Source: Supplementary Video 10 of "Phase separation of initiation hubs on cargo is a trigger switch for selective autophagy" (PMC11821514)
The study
The authors ask how the autophagy machinery assembles on the surface of selective cargoes in living budding yeast and human cells. Atg11 is a scaffold protein recruited by the cargo receptor; one cargo is the Ape1 protein complex.

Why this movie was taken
It is one of twelve time-lapse examples (Videos 1–12, one shared caption) of Atg11 at the Ape1 complex. Live yeast in mid-log growth express GFP–Atg11, BFP–Ape1 and extra copper-induced untagged Ape1 (50 µM CuSO4), which enlarges the cargo. Some of the examples may come from cells that also carry Vac8-mCherry; which strain this is is not stated. The frames show one very small crop (20 by 20 pixels) with only a green signal, taken to be GFP–Atg11; the cargo and vacuole are not visibly marked. Kymograph time-lapses were taken every 20 s, probably also here; no clock or scale bar is visible, and many frames in the file are repeats.

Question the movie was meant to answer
How does the GFP–Atg11 signal at the cargo behave over time?

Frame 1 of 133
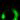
In growing yeast, the Cvt pathway delivers the aminopeptidase precursor Ape1 to the vacuole by selective autophagy. Ape1 assembles into a condensate-like complex, and the receptor Atg19 coats its surface. Other work shows that Atg19, once phosphorylated by Hrr25, binds Atg11, which then gathers Atg1 kinase and Atg9 vesicles so that a membrane can form around the cargo. This normally happens at the vacuole, where Vac8 binds Atg11 directly but weakly, so that clustering is needed to hold it (PMC8664900). Atg11 clusters are reported all around Ape1, merging at the vacuole only once autophagy is induced (PMC12674472). Here, copper-driven untagged Ape1 swells the cargo enough to ask where on its surface Atg11 sits.

At the start, GFP–Atg11 is already recruited but unevenly distributed. It forms a curved band along one flank, brightest toward its lower end at the crop edge, and a compact focus on the opposite side, with a dark interior between them and little Atg11 over the upper side. The wider companion view of the same cell (Supplementary Video 9) shows that both lie on one round cargo. The band runs along the vacuole, overlapping its membrane marker, probably Vac8-mCherry, while the focus faces away from the vacuole. Below the crop the band curls a little further and ends; no bright Atg11 joins it to the focus. The band is therefore probably the pool held from both sides, by Atg19 on the cargo and Vac8 on the vacuole, whereas the focus is a cluster held on the cargo without the vacuole.

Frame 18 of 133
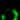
Atg11 keeps the same two-sided arrangement on what is probably one cargo, with no sign yet of gathering into a single site. The band along one flank holds its curve and length, and brightness only shifts back and forth within it, so this Atg11 pool is stably held at this scale, either by slow exchange or by balanced binding and release on the receptor coat. The movie cannot separate these.

The opposite focus stays bright through most of the interval, then in the latest frame is dimmer, its upper end has drawn back, and it reaches further toward the crop edge. Atg11 may be leaving or sliding along the surface there, but the cargo turning or the focus drifting out of the focal plane would look the same, and one frame is too little to call it a loss. A very faint arch intermittently bridges the two pools, weakly supporting a shared cargo surface with sparse Atg11 between them, though it is barely above background.

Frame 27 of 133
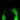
Atg11 still occupies two separate stretches of one cargo surface, and both shift slightly around it in the same sense. At the earlier time point of the interval the flank is still bright along its length. By the latest frame its middle has dimmed by about a sixth, its upper end reaches further over the shoulder, and the lower end looks brighter and broader at the crop edge. The opposite focus brightens a little and sits closer to the crop edge, so its earlier dimming was not a lasting loss of Atg11.

The wider view of the same cell argues against Atg11 collecting on the side cut off by the crop: the tail of the band below the crop loses signal while the upper end gains. Band and focus both turn about 7–8° around the cargo in the same direction, so a small rotation of the cargo is the simplest explanation, carrying the band's tail into view and the focus toward the edge. Movement of Atg11 along the receptor coat is not needed. The two pools stay apart, with no single gathering site, and the wider view shows no join beyond the crop.

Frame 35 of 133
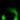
Atg11 now shows weakly on part of the upper cargo surface that had carried little of it. A faint patch first appears between the two pools. By the latest frame it is no longer distinct, and the curved band instead tapers into a dim extension reaching toward that position. The extension follows the cargo's outline and leaves the interior dark, as expected for Atg11 on the surface of one large Ape1 complex. Atg11 may be binding open receptors there or spreading along the coat, though a slight tilt of the cargo could also bring this stretch into focus.

The flank first stays bright and then dims by about a quarter along its middle, at one time point, while its lower end also weakens somewhat. The opposite focus becomes a little brighter and more compact. That could be Atg11 exchanging between pools, but no transfer is visible and a single time point cannot show it. The two remain separate, without a single initiation site.

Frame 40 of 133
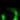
Atg11 has drawn back from most of the upper cargo surface it weakly covered before, and is again concentrated along the flank that lies against the vacuole. At this single new time point the dim extension shortens to a stub at the band's shoulder, leaving a trace beyond it barely above background, while the flank below the shoulder and the band's lower end each brighten by about 15%. Sparse Atg11 on the upper side may be short-lived, as expected if molecules there bind only the receptor coat, whereas those at the flank can probably also bind Vac8 on the vacuole. That weak double attachment is a better reason for retention on this side than an uneven receptor coat, though neither is tested here.

The opposite focus stays bright and sits slightly further up. The whole cargo has shifted a little the same way, and band and focus have both turned back by a few degrees, so the retreat of the extension may be partly the cargo turning rather than Atg11 unbinding. The two pools remain apart, and Atg11 has not gathered into a single site.

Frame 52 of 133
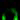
Atg11 is thinning along the middle of the flank and becoming concentrated lower down, on the part of the cargo pressed against the vacuole. The flank first brightens and broadens, then fades over successive time points to a dim arc, while its lower end becomes brighter and wider at the latest one. The opposite focus loses its upper tip but stays bright below. The abrupt step from dim to bright follows a compression block, so it should not be read as a real Atg11 boundary.

The wider view of the same cell confirms the bright lower stretch and places it at the vacuole contact; the tail below the crop continues to fade, so Atg11 is not collecting out of view. The share of the band's signal in this stretch rises from about 36% to 45%, as the middle falls from 25% to 17%, with little change in total signal. Atg11 may be leaving the middle flank and being retained lower down by Vac8, other Atg11 or its partners. The cargo shows no clear turn to explain it, but a tilt or focal shift cannot be excluded, and the peak rests mainly on one time point. The two pools still have not visibly merged.

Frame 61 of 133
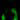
Atg11 looks more even along the flank mainly because the bright lower stretch has faded, so its concentration there was brief. The band's lower end loses about a third of its signal in one step. The middle of the flank does not recover the brightness it lost earlier and stays at a similar, low level, so its thinning is not undone. Only the shoulder gains, brightening into a patch at the latest time point just above the flank, where the cargo begins to curve away from the vacuole.

Loss below and gain at the shoulder would fit Atg11 moving along the receptor coat, or unbinding and rebinding, but no moving patch can be followed between them. The focus also dims somewhat, and overall signal is now about 30% lower than at the start. Other cells in this series fade at a similar pace, so much of that decline is probably photobleaching and not Atg11 leaving the cargo; relative changes within the band are the safer guide.

Both pools end slightly displaced in the same direction, so the cargo drifted a little. A faint trace toward the focus is barely above background. Atg11 has still not gathered into a single initiation site.

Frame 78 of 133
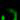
Atg11 keeps its two-pool arrangement, with the focus now the brightest single spot although the vacuole-side band still holds far more Atg11. The focus drops early and then climbs back to about its former level, while the band fades gradually. The shoulder dims over several time points and the lower end stays bright until it weakens in the latest frame. Summed over the whole cargo in the wider view of the same cell, the focus carries a little over 40% as much signal as the band, no more than it did before, so the balance of Atg11 has not really tipped.

The early dip of the focus coincides with band and focus turning a few degrees the same way around the cargo, so a small rotation or focal shift can account for it. The slow fading of the band is probably mostly photobleaching. Nothing in the frames requires Atg11 to leave the flank and be captured at the focus, and no signal can be followed from one pool to the other.

A dim extension again reaches over the upper surface, as it did before retracting earlier. It stops short of the focus, and Atg11 is not consolidating into one initiation site.

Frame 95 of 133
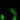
Atg11 is held in two concentrations on the vacuole-side band, one along the vacuole contact and one at the shoulder, whose relative brightness changes. A bright patch forms low on the shoulder. At the next distinct time point that stretch has dimmed and the shoulder patch higher up is the brighter one, then it lengthens and weakens. This could be a cluster sliding along the receptor coat, but Atg11 was already present at the higher position before the lower patch appeared, so brightening at one site and then the other, by local binding and release, fits at least as well. The stretch between the shoulder and the flank is only moderately dimmer, and in the wider view of the same cell the band remains continuous, so the flank has not broken up; compression sharpens the gap seen here.

The focus moves up its side in the latest frame and appears whole within the crop, so it is a compact cluster and not the tip of a longer band. Band and focus turn back around the cargo together by about 5–8°, and both also move slightly away from the vacuole side, so this is probably movement of the cargo. The upper extension has largely faded, and the two pools remain apart.

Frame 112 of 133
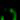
Atg11 now holds a steadier concentration at the shoulder of the flank. The shoulder patch stays near the same place through several time points before becoming compact at the band's upper end, while the flank below it stays thin. That persistence fits a locally retained cluster, perhaps held by Atg11 binding to itself or its partners, and makes a cluster travelling along the receptor coat less likely. The flank looks more even by the end because its lower stretch dims toward the level of the stretch above, not because new Atg11 fills in.

The opposite focus is brightest early, then dims and retracts toward the crop edge. At the latest time point the band and the focus turn together by roughly 10° around the cargo, and total signal dips, so the retreat is probably the cargo turning and slipping slightly out of focus; Atg11 need not be unbinding there. A faint patch between the pools, barely above background, hints at sparse Atg11 over the upper cargo surface. The pools have not visibly merged.

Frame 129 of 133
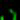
Atg11 remains at the opposite focus, whose retreat was temporary, but its brightness simply alternates: it rises, falls, rises sharply and falls partway back over four time points. Such swings last about one time point, as expected from focal flicker or fast binding and release, and give no sign of a trend. The flank's lower stretch, against the vacuole, ends brighter. The wider view of the same cell shows no bright Atg11 store beyond the crop that could feed either pool, so any real gain would have to come from the cytosol or from above or below the focal plane.

The shoulder concentration stays in nearly the same place through every distinct time point, ending as a compact patch joined to the flank by a thinner stretch. This strengthens the case for a locally retained Atg11 cluster, perhaps held by self-association or partner binding. It lies near the upper edge of the contact with the vacuole, whose membrane marker also reaches further up the cargo than at the start, so the band and the contact appear to have shifted together. The faint patch on the upper surface fades out, as sparse Atg11 there has done before.

Near the movie's end, Atg11 remains in two separate pools, one along the vacuole and one facing away. They do not join below the crop in this plane, and Atg11 has not gathered into a single initiation site.

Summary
In the Cvt pathway, Atg19 coats the Ape1 complex and, as known from other work, binds Atg11 once phosphorylated. Atg11 then gathers Atg1 and Atg9 vesicles to begin a membrane, and Vac8 holds clustered Atg11 at the vacuole (PMC8664900). Copper-driven Ape1 enlarges the cargo enough to see where Atg11 sits. This movie is a crop of the cell shown whole, with its vacuole, in Supplementary Video 9.

In frame 1, Atg11 is already present as a curved band along the vacuole side of one round cargo and a compact focus on the side facing away. Sparse Atg11 reaches over the upper surface around frames 31–35 and has mostly gone by frame 40. Atg11 is briefly concentrated low on the vacuole contact at frame 52, while the middle of the flank thins. From about frame 61 a patch appears at the band's shoulder, and it is a steady local concentration from frame 91 to frame 129. Over the movie the band's lower tail fades and its upper end extends, while the focus turns about 10° the same way around the cargo.

The file holds 31 distinct time points, about 10 minutes if they are 20 s apart. Total signal falls by about a third, as in three other cells of the series (about 40%), so most of the dimming is probably photobleaching. Neither membrane formation nor delivery to the vacuole can be seen.

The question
Atg11 remains at the cargo throughout, in two unequal pools: about 70% of the surface signal in the vacuole-side band and most of the rest in the focus. The pools never merge into one site. Frames 1, 35, 52, 95 and 129 show this persistence, and frames 91 to 129 show a concentration persisting at the shoulder. The focus does not gain as the band loses; their short-term changes are not opposed.

The movie answers the question partly. It shows persistent, uneven Atg11 with short-lived fluctuations of about 10%, many of them shared with small turns and drift of the cargo. It cannot separate binding exchange from sliding or focal change. The wider view shows no join or gathering site beyond the crop in this plane. Three other cells of the series also show several Atg11 patches with part of the signal against the vacuole. Unmerged clusters fit growing cells, since merging at the vacuole is reported on autophagy induction (PMC12674472).

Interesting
1. Atg11 is most extensive where the cargo meets the vacuole, yet a bright focus persists on the far side. Vac8 binding probably widens and holds the first pool, while the focus must be held without the vacuole, perhaps by Atg11 self-association on the receptor coat. I am fairly sure of the pattern but not of its cause. Imaging the same cargo without Vac8, with labelled Atg19 and in three dimensions, would test this: the band should shrink into foci if Vac8 holds it.

2. Atg11 builds up at the shoulder: its share of the band rises from about 12% to 25%, while the tail at the other end shrinks. A turn of the cargo with its contact explains part of this; a locally retained cluster could explain the rest. Confidence is moderate for the pattern, low for the cause. Co-imaging Atg1, Atg9 and Vac8, and Atg11 mutants defective in self-association, would test it.

3. Pool brightness fluctuates from one time point to the next without a matching change in the other pool. Atg11 may exchange with the cytosol, or the focal plane may flicker. Confidence is low. Photobleaching one pool, with a cargo-surface marker to track rotation, would distinguish these.

